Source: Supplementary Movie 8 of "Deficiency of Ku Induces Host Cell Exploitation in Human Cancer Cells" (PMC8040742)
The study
The authors use live-cell imaging and confocal microscopy to follow how human cancer cells behave and interact with their neighbours, in relation to the state of Ku (Ku70/Ku86). They use HCT116 colorectal cancer cells with a conditional Ku70 deletion, and DAOY cells, a line derived from a desmoplastic cerebellar medulloblastoma.

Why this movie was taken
It is part of the description of DAOY cells in culture. The view is a single grey phase-contrast panel with no fluorescence colour visible in the two frames checked. DAOY cells for live imaging were generally made to express a membrane-targeted fluorescent reporter; whether these cells carry it is not stated. The cell followed has two nuclei at the start. DAOY recordings were made every 4 min for 48 h on a Nikon BioStation; the part shown here is not stated, and no clock is visible. The caption gives a scale bar of 25 µm, but none is visible in the frames checked.

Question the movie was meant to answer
What happens to this cell and its nuclei over time?

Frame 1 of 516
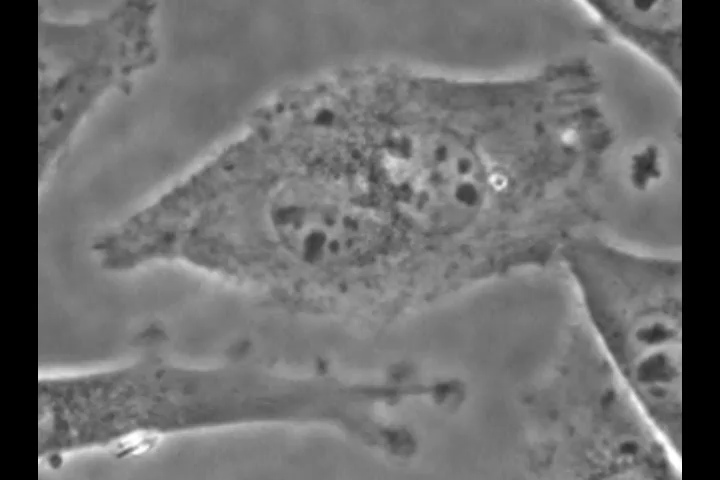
This is a DAOY medulloblastoma cell in interphase, flattened on the dish and carrying two separate nuclei in one cytoplasm. Phase contrast shows dense material as dark, so each nucleus appears as a smooth oval holding several dark nucleoli, the sites of ribosome assembly. Their presence, with a visible nuclear outline, argues that neither nucleus is in mitosis, when nucleoli normally disassemble. Granular organelles crowd between the nuclei, probably around a shared centrosome and Golgi region, though neither is labelled. The cell is anchored and polarised, with a narrow tapering end and a broader, ruffled end that reaches its neighbours.

Normally one nucleus duplicates its DNA, one spindle separates the copies, and cytokinesis makes two mononucleate cells. Two nuclei usually mean that cytokinesis failed or that two cells fused; this frame cannot say which. Such a cell probably has extra centrosomes as well as extra DNA. In other cells p53 often arrests this state, but DAOY is reported to carry mutant p53, so it may keep cycling. The movie asks whether the nuclei stay apart, merge, or enter mitosis together, and how their chromosomes are then shared. Ku, a DNA-end-binding repair factor, is the study's wider interest, but nothing here reports its state.

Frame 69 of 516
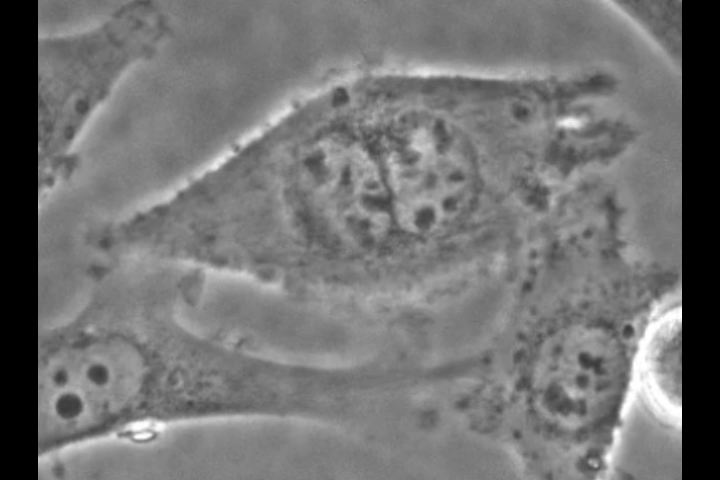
The two nuclei draw together until they lie side by side, but they remain separate and in interphase. Both keep dark nucleoli and visible outlines, and a dark seam still divides them, probably cytoplasm and organelles squeezed between two envelopes. Close contact comes early, while the tapered-end nucleus settles level with its partner only late, so the pair now looks like one cleft body. The granular organelles collect at the notch between them. In other cells, dynein and kinesin on the envelope pull nuclei along microtubules toward shared centrosomes. That would explain this pairing, although actin flow or crowding could contribute. Contact alone is not fusion, which would need the envelopes to join.

The cell stays spread and polarised, still ruffling at its broad end. Around it, one neighbour migrates in beside that end while another leaves, and the cell below extends a process that reaches the newcomer. The followed cell shows no mitotic rounding, so its nuclei are being repositioned without division.

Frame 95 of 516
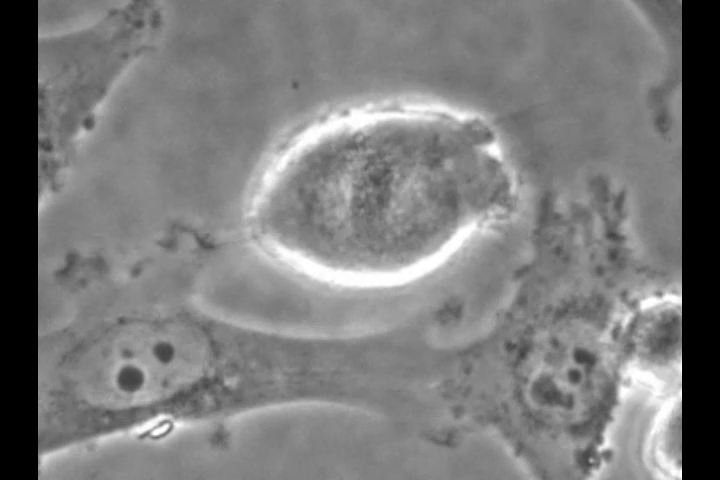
The binucleate cell enters mitosis, and both nuclei go in nearly together. Until late in the interval it stays flat and its nuclei keep their nucleoli. The nucleoli then fade: one large one lingers in the broad-end nucleus after its partner's have gone, and finally none remain. The neighbours below keep theirs, so this is not a focus effect. Shared cytoplasm probably exposes both nuclei to the same rise in cyclin B–Cdk1, which stops ribosomal gene transcription, dismantles nucleoli and drives chromosome condensation.

The cell rounds up over the same short period, about 8 min if images are 4 min apart, pulling in both ends and leaving thin retraction fibres on the dish. In other cells, this reflects adhesion loosening, cortical myosin tension and osmotic swelling, making room for the spindle.

The nuclear outlines are now indistinct, suggesting prometaphase, with envelopes breaking down rather than fusing. The dark central band could be gathering chromosomes or the organelles from the old seam. Entry into mitosis shows that two nuclei did not arrest this cell. At the field edge, a neighbour that had already rounded cleaves into two bodies by the end, an ordinary-looking two-way division.

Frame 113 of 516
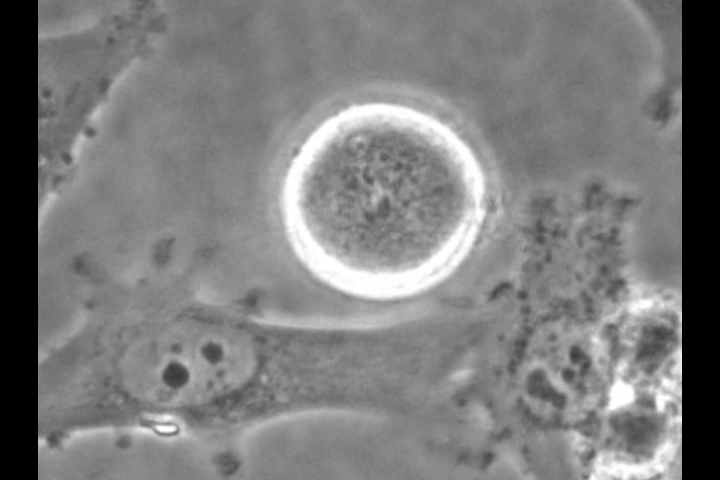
The cell completes mitotic rounding, and its two nuclear territories give way to a single shared interior, as expected if both envelopes have broken down. The two paler areas flanking the central band fade early, while the cell changes quickly from a lemon shape to nearly a sphere; after that it rounds only slightly more. The ruffled end shrinks to a small membrane remnant and its retraction fibres fade, so few visible attachments remain.

The dark central band breaks up rather than sharpening, which favours organelles from the old seam over a forming metaphase plate. Short dark bodies later stand out among the granules in the centre. They are probably condensed chromosomes from both nuclei, though mitochondria could look similar without a DNA label.

No metaphase plate or furrow is visible, so this is probably prometaphase. If extra centrosomes are present, they may be organising several poles, and unattached kinetochores would hold back anaphase through the spindle checkpoint.

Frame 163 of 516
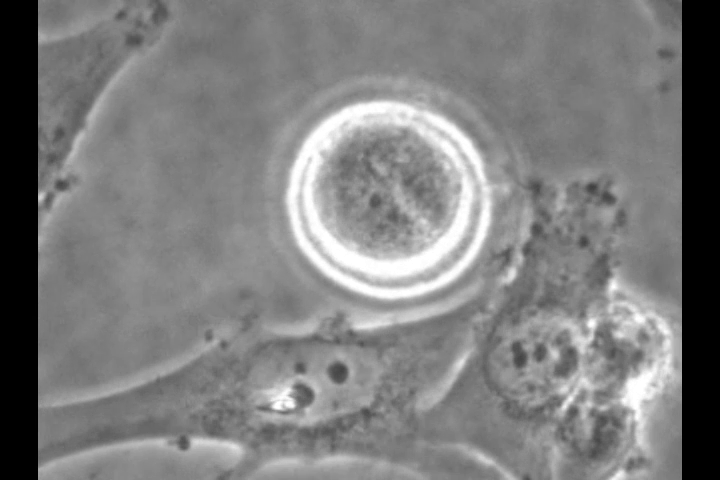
The cell holds in mitosis: it stays a smooth sphere of nearly constant diameter, with no furrow, polar elongation or respreading. Its rim splits into two rings, an optical effect of a tall sphere that probably means slightly more rounding, not shrinkage. Each recorded image is shown for four or five frames, so at 4 min per image this hold lasts about 48 min and brings the time since rounding began to a little over an hour. Doubled chromosomes and probably extra poles would make attachment slow, leaving the spindle checkpoint unsatisfied and cyclin B preserved.

Inside, dark bodies gather around a small pale clearing near the centre for much of the interval, without settling into a plate. Chromosomes arranged around a spindle could look like this, but so could organelles around a vacuole. A pale straight line across the centre at the end might be an organelle-free spindle region or a plate edge-on, but it is too brief to decide.

The neighbours beside it stay in interphase. The one below glides toward the right-hand cell, whose nucleus turns about half a turn: its large nucleolus swings around the smaller ones. In other cells dynein drives such rotation; pressure from the rounded cells crowding it could contribute.

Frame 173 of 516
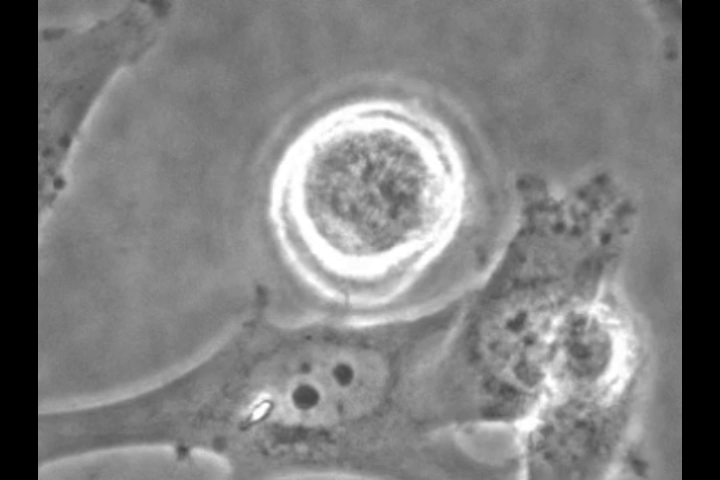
The cell ends its quiet hold in mitosis and begins to lose its spherical symmetry. At first it barely changes. The pale central line has gone by the next recorded image, leaving only short pale streaks, so it was not a stable structure. It could have been a plate seen edge-on that then rotated, or an organelle-free spindle zone that dispersed; without a DNA label I cannot tell.

Late in the interval the outline becomes angular, with a flattened side and a blunt corner facing the cell below, while the interior turns coarsely mottled. The actomyosin cortex is probably no longer contracting evenly. In other cells, falling Cdk1 activity and spindle signals redistribute RhoA and myosin at anaphase, but uneven tension during a prolonged arrest can also distort the cortex. No separating chromosome masses or clear furrow are visible, so anaphase is not established.

The neighbours beside it stay in interphase, still showing nucleoli. Of the rounded cells beside the right-hand cell, the lower one flattens and begins to spread while the other stays round, and the right-hand cell's nucleoli shift again.

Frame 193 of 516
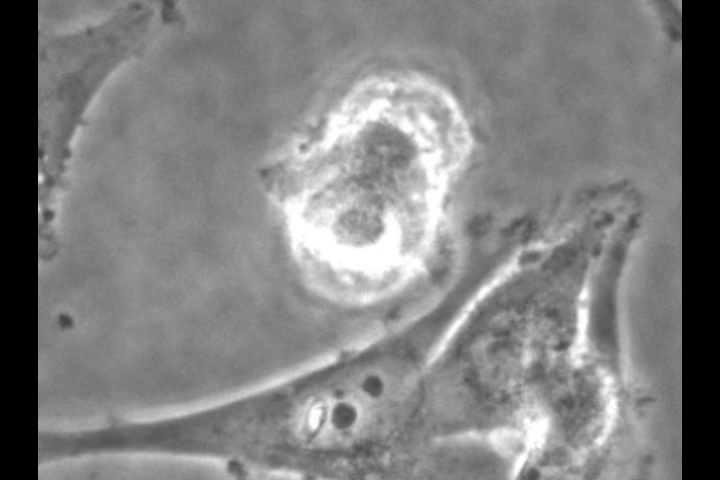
The cell abruptly leaves its rounded mitotic state, probably through anaphase and an attempted division, though the chromosomes cannot be followed. Between one recorded image and the next, nominally 4 min and nearly 80 min after rounding, its sphere breaks into about three uneven lobes with bubbling margins and bright clefts between them. More than two lobes would fit furrowing between several spindle poles, as extra centrosomes can produce in other cells. Mitotic slippage with disordered cortical contraction could look similar.

The lobes do not separate. Over the next few minutes they draw back toward one compact body, so some furrows may relax, perhaps because chromatin blocked them or no stable midzone formed, or the lobes may simply overlap. The cell then elongates. Two dark masses emerge inside, and its bright rim begins to indent between them. They may be chromatin or organelle clusters, as no nuclear outlines or nucleoli are visible yet. Thin, ruffled margins and a pointed corner extend from one flank as adhesion resumes, and this recovery argues against apoptotic blebbing.

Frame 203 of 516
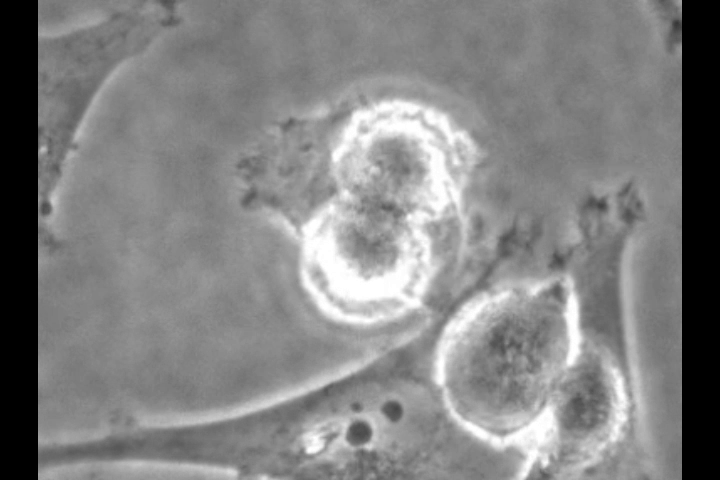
The followed cell pinches into two unequal lobes while it reattaches. The indentation between them deepens on both flanks into a waist, leaving a dark, granular neck between the lobes. Each lobe holds a dark central mass, probably reforming chromatin with organelles, but neither shows a clear nuclear outline or nucleoli. This fits late cytokinesis, with an actomyosin ring narrowing the cell. The lobes could instead be adhering and spreading apart around a partial furrow that later fails. At the waist, a ruffled lamella spreads outward and still borders both lobes, so separation is not shown.

The right-hand neighbour now enters mitosis. It first pulls back its upper margin, leaving ruffled remnants and keeping one small dark body, possibly a last nucleolus. It then rounds, within about 8 min at 4 min per image, into a large body with granular contents and no visible nucleoli. The cell below keeps its nucleoli and remains in interphase.

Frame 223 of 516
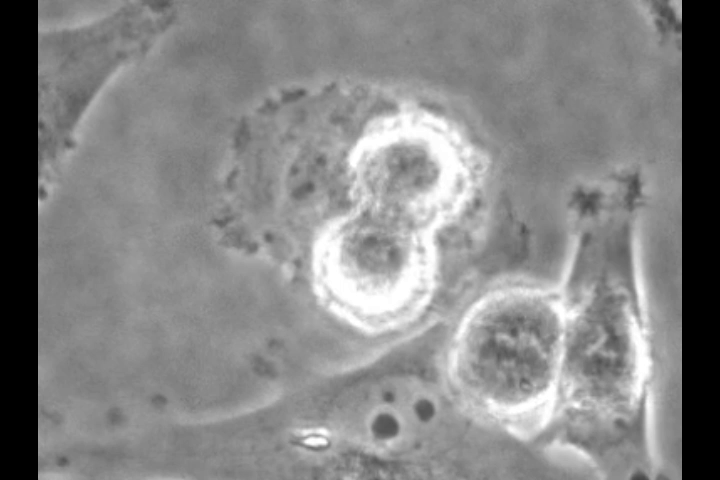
The divided cell now shows a third nucleus, which makes a three-way mitosis the likeliest reading. Beside the two rounded lobes, its flat, ruffled margin widens, and a dark patch within it resolves into a pale oval holding several dark nucleoli. I read that margin earlier as a lamella bordering both lobes, but it probably belongs to a third, faster-spreading territory. Nucleoli mean that an envelope has re-formed and ribosomal transcription has resumed, so this part has left mitosis, about 40 min after the cell first broke into lobes. Three nuclei fit a tripolar spindle built from extra centrosomes, although a scattered chromosome group after slippage could also form one. Chromosomes would then probably be shared unequally.

The two lobes stay round, with dark spots inside that may be early nucleoli. The waist between them narrows by about a quarter, so a furrow is probably still contracting, but a granular neck remains and cytokinesis is incomplete.

The right-hand neighbour remains rounded in mitosis, and short dark bodies, probably chromosomes, become clearer inside it. The smaller cell pressed against it elongates and spreads. The cell below stays in interphase.

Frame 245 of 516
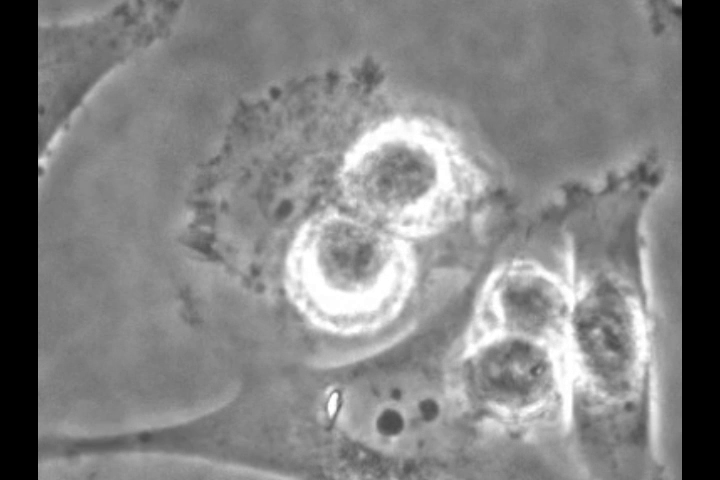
The followed cell's two rounded lobes stop pinching apart while its third part keeps spreading. Their spacing stays nearly constant and the waist shows no further lasting narrowing, although the granular bridge inside it thins to a dark partition. Cytokinesis between them has therefore advanced little: a thin membrane may be forming across the neck, or the lobes may only be tilted differently. Neither lobe flattens or shows a convincing nucleus. The third, flat territory pushes its ruffled margin outward, probably by actin polymerisation. Its nucleus keeps nucleoli, and one becomes more prominent, perhaps by fusion of smaller ones. Whether it is cut off from the lobes remains unclear.

The right-hand neighbour provides a contrast. Dark bands, probably chromosomes near a plate, appear and then blur as it holds its round shape. Then, within one recorded image, it cleaves into two unequal-looking bodies, about 40 min after rounding, roughly half the time the followed cell stayed round. This fits a bipolar division, with any size difference possibly due to tilt.

The smaller cell beside it joins its two ruffled tips into a broad lamella reaching toward the lobes. The cell below stays in interphase and narrows one arm.

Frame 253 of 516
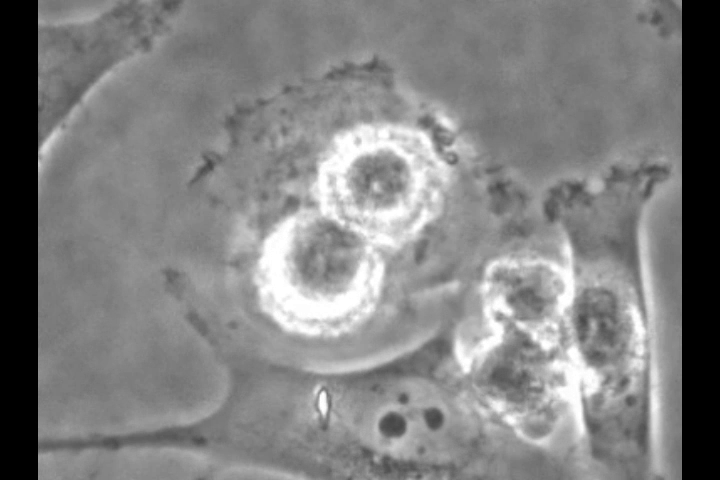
The followed cell's two rounded products stay together and shift as a pair toward the third nucleus. The boundary between them becomes cleaner: the granular neck gives way to a bright cleft, which suggests the furrow has pinched further, although a thin bridge could lie hidden beneath it. Their shared movement fits such a bridge, or two bodies carried on one spreading sheet. Neither flattens. Ruffled membrane now borders the pair on several sides, and the third territory's margin reshapes, partly withdrawing on its outer flank. Its nucleus is harder to trace, with one nucleolus now close beside the lobes, so its independence remains unproven.

The right-hand neighbour's daughters change faster, late in the interval, from smooth bodies to lumpy ones with clear blebs, one at the lower daughter's outer pole. In other dividing cells, polar blebs release cortical pressure during cytokinesis. That is likelier than apoptosis this soon after cleavage, but respreading would have to confirm it. The cell below remains in interphase, its nucleoli unchanged.

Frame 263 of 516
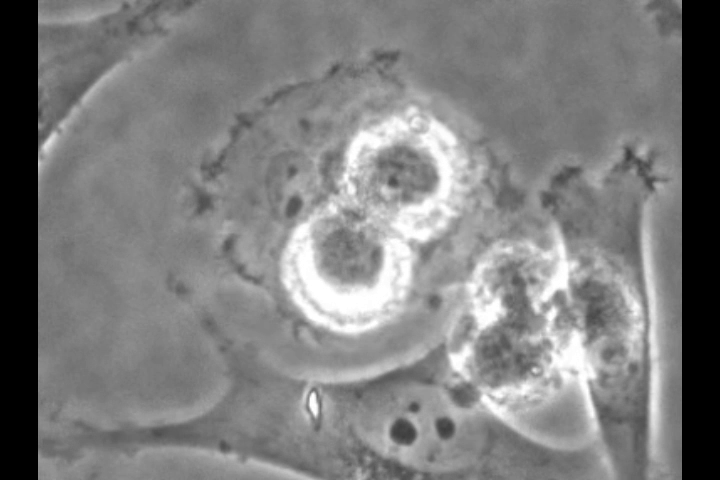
The third nucleus is again distinct beside the rounded pair, which shifts away from it. Its pale oval outline and two dark nucleoli return and sharpen, so my difficulty tracing it came from the lobes crowding over it, not from its loss. Its flat territory rebuilds a nearly continuous ruffled rim, probably by renewed actin assembly, while the lobes still fail to flatten.

Between those lobes, the bright cleft gives way late to a broad granular neck. That weakens my reading of further pinching: the furrow may be relaxing, or a remaining bridge may simply have turned into view. A dark spot stands out in the upper lobe, possibly an early nucleolus, but no nuclear outline confirms it.

The right-hand daughters lose their large blebs and pull into a compact, granular pair, with dark material now spanning their boundary. Smoother edges favour recovery over apoptosis, but respreading is not yet clear, and overlap could mimic rejoining. The cell below stays in interphase.

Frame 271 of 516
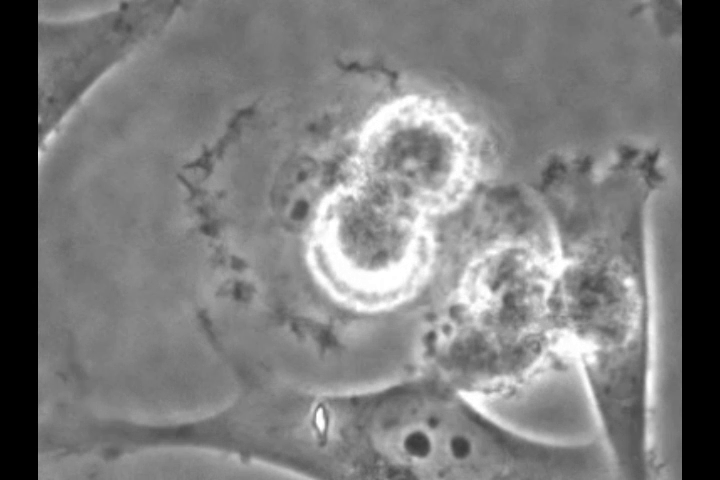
The followed cell's two rounded products draw slightly closer, and the granular connection between them widens, so no lasting division between them is established. Early on they keep their spacing; later their dark interiors appear almost continuous across the waist. In other cells, furrows regress when contractile-ring actomyosin or midzone signals fail to hold them, or when chromatin lies in the way. A change of tilt or overlap would look the same, so rejoining is not proven. The dark spot I suggested might be an early nucleolus in the upper lobe does not persist, so it was probably a granule.

The third nucleus keeps its two main nucleoli, while its territory pushes a thin lamella outward behind scattered ruffles, so spreading continues there while the lobes stay tall.

The right-hand daughters begin to flatten. The lower one loses much of its bright edge and carries small dark ruffles or vesicles, while a thin granular sheet, probably the upper one's, extends toward the lobes. This respreading supports post-mitotic recovery over apoptosis.

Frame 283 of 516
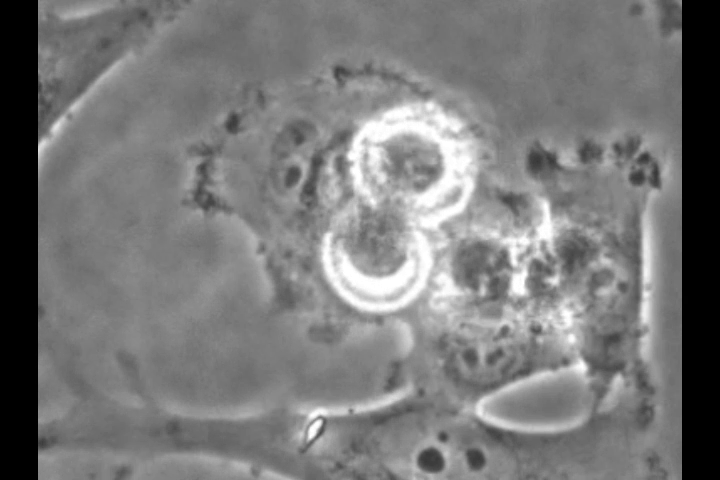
The right-hand group progresses from respreading toward interphase. Its lower, flattened territory gains a pale nucleus with several dark nucleoli, first granular and then distinct late in the interval. This implies a re-formed envelope and resumed ribosomal transcription, so recovery is now much better supported than apoptosis. The bodies above it lose most of their bright rims but stay granular, with a possible second nucleus to their right. Which of these nuclei belong to the two daughters, rather than the smaller cell pressed among them, is uncertain. Thin margins also extend over the bare dish below.

In the followed cell, the third nucleus shows both nucleoli clearly again, and a dark-flecked strip lies between it and the upper lobe. Its territory first keeps a smooth, rounded edge, then withdraws along the lower outer flank, leaving a concave margin and ruffles at one corner. Actin protrusion is probably becoming confined there as this territory polarises. The lobes remain round. Their waist briefly becomes a sharp cleft and then a granular bridge again while their spacing hardly changes, so tilt may explain these swings as well as any change in the furrow.

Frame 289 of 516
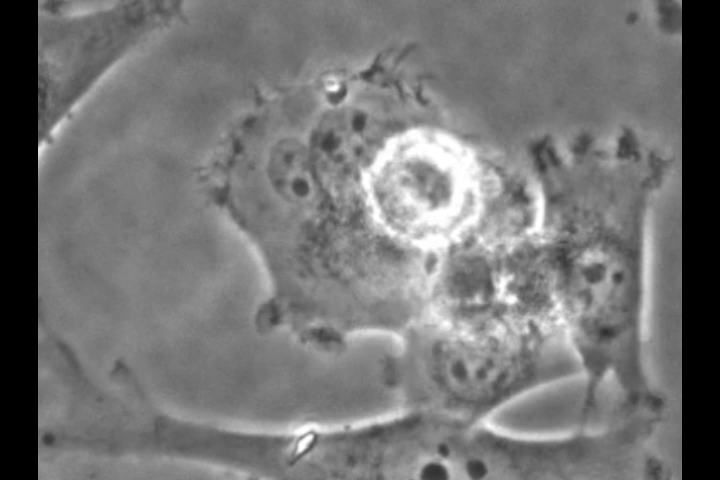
The lower rounded product spreads out at last, and the flat territory now shows two nuclei, so the followed cell appears to have returned to a binucleate state while one product stays round. Where that lobe stood tall and bright-edged there is now a thin, granular sheet continuous with the territory, with no visible boundary between them. The second nucleus, with several dark nucleoli, lies beside the known one. It is unlikely to have come from the flattened lobe: the new sheet holds granular organelles but no clear nucleus, whereas a dark-flecked strip already lay in the second nucleus's place beside the upper lobe. It was more probably half hidden under the rounded pair. If the cytoplasm is truly shared, cytokinesis failed along one side of a three-way division; overlapping sheets could look the same. My view of three separating products therefore now looks too simple.

The remaining lobe keeps a bright, uneven rim and no clear nucleus. In the right-hand group, a second nucleus with distinct nucleoli becomes clear, supporting return to interphase.

The lobe flattens between one recorded image and the next, nominally 4 min, so once adhesion began its cortex gave way quickly.

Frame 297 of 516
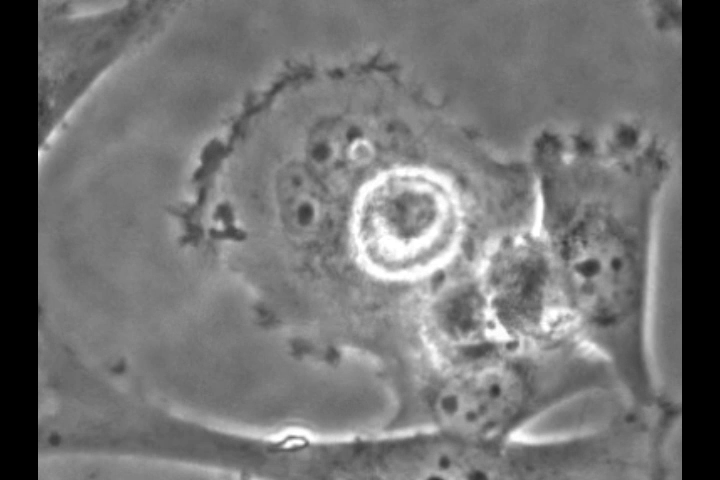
The flat binucleate territory is spreading outward as an interphase cell, while the remaining round product stays tall. Ruffles first appear along the concave flank, and that flank fills in. A nearly continuous ruffled arc then forms around the outer edge, consistent with actin assembly pushing a broad lamella over the dish. Both nuclei keep outlines and nucleoli. A fainter oval with a dark spot lies beside the upper one, possibly a small extra nucleus from uneven chromosome sharing.

The round product loses its side bleb and becomes a smooth sphere with no visible neck. It could sit on the sheet as a separate cell, or be a tall dome still continuous with it, since any connection would be hidden beneath. Its cortex remains contracted and poorly adhered, and its interior shows no clear nucleus.

In the right-hand group, the lower nucleus shifts toward the cell below and its nucleoli sharpen. The two granular bodies above regain a bright cleft, so they have not fully flattened, and which nuclei belong to the daughters remains unsettled.

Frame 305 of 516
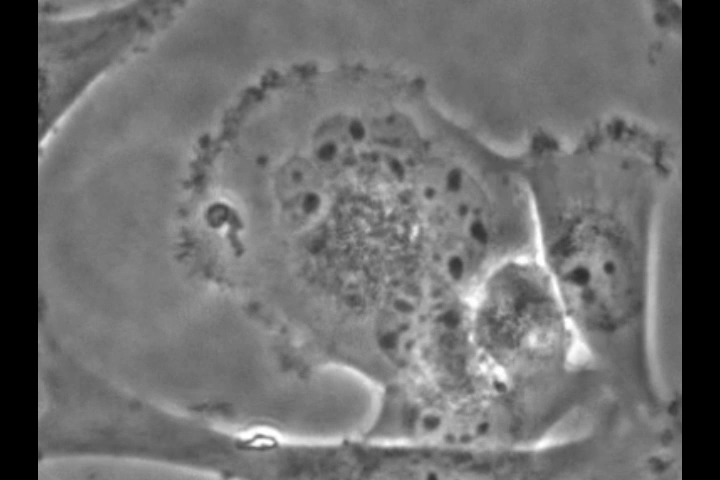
The last rounded product spreads and appears to merge into the flat territory, so the followed cell now looks like one large multinucleate cell. Where the sphere stood, a granular organelle mass fills the centre, with no cell boundary around it. Pale nuclei with dark nucleoli ring it: the two known ones, the fainter oval beside the upper one, and a newly visible large nucleus facing the right-hand group. A further nucleus lies below, though it could belong to that group. Probably cytokinesis failed on all sides after multipolar chromosome separation. Overlapping sheets could still hide a boundary. Clustered centrosomes and microtubules probably gather the organelles centrally and hold the nuclei around them, but neither is labelled.

In the right-hand group, the body nearer this cell flattens and shows a possible nucleolus, while the other stays compact with a bright rim.

The sphere flattens between one recorded image and the next, nominally 4 min, about 12 min after the first lobe did. The two lobes therefore stayed round for nearly two hours after the cell first broke up, then respread almost together.

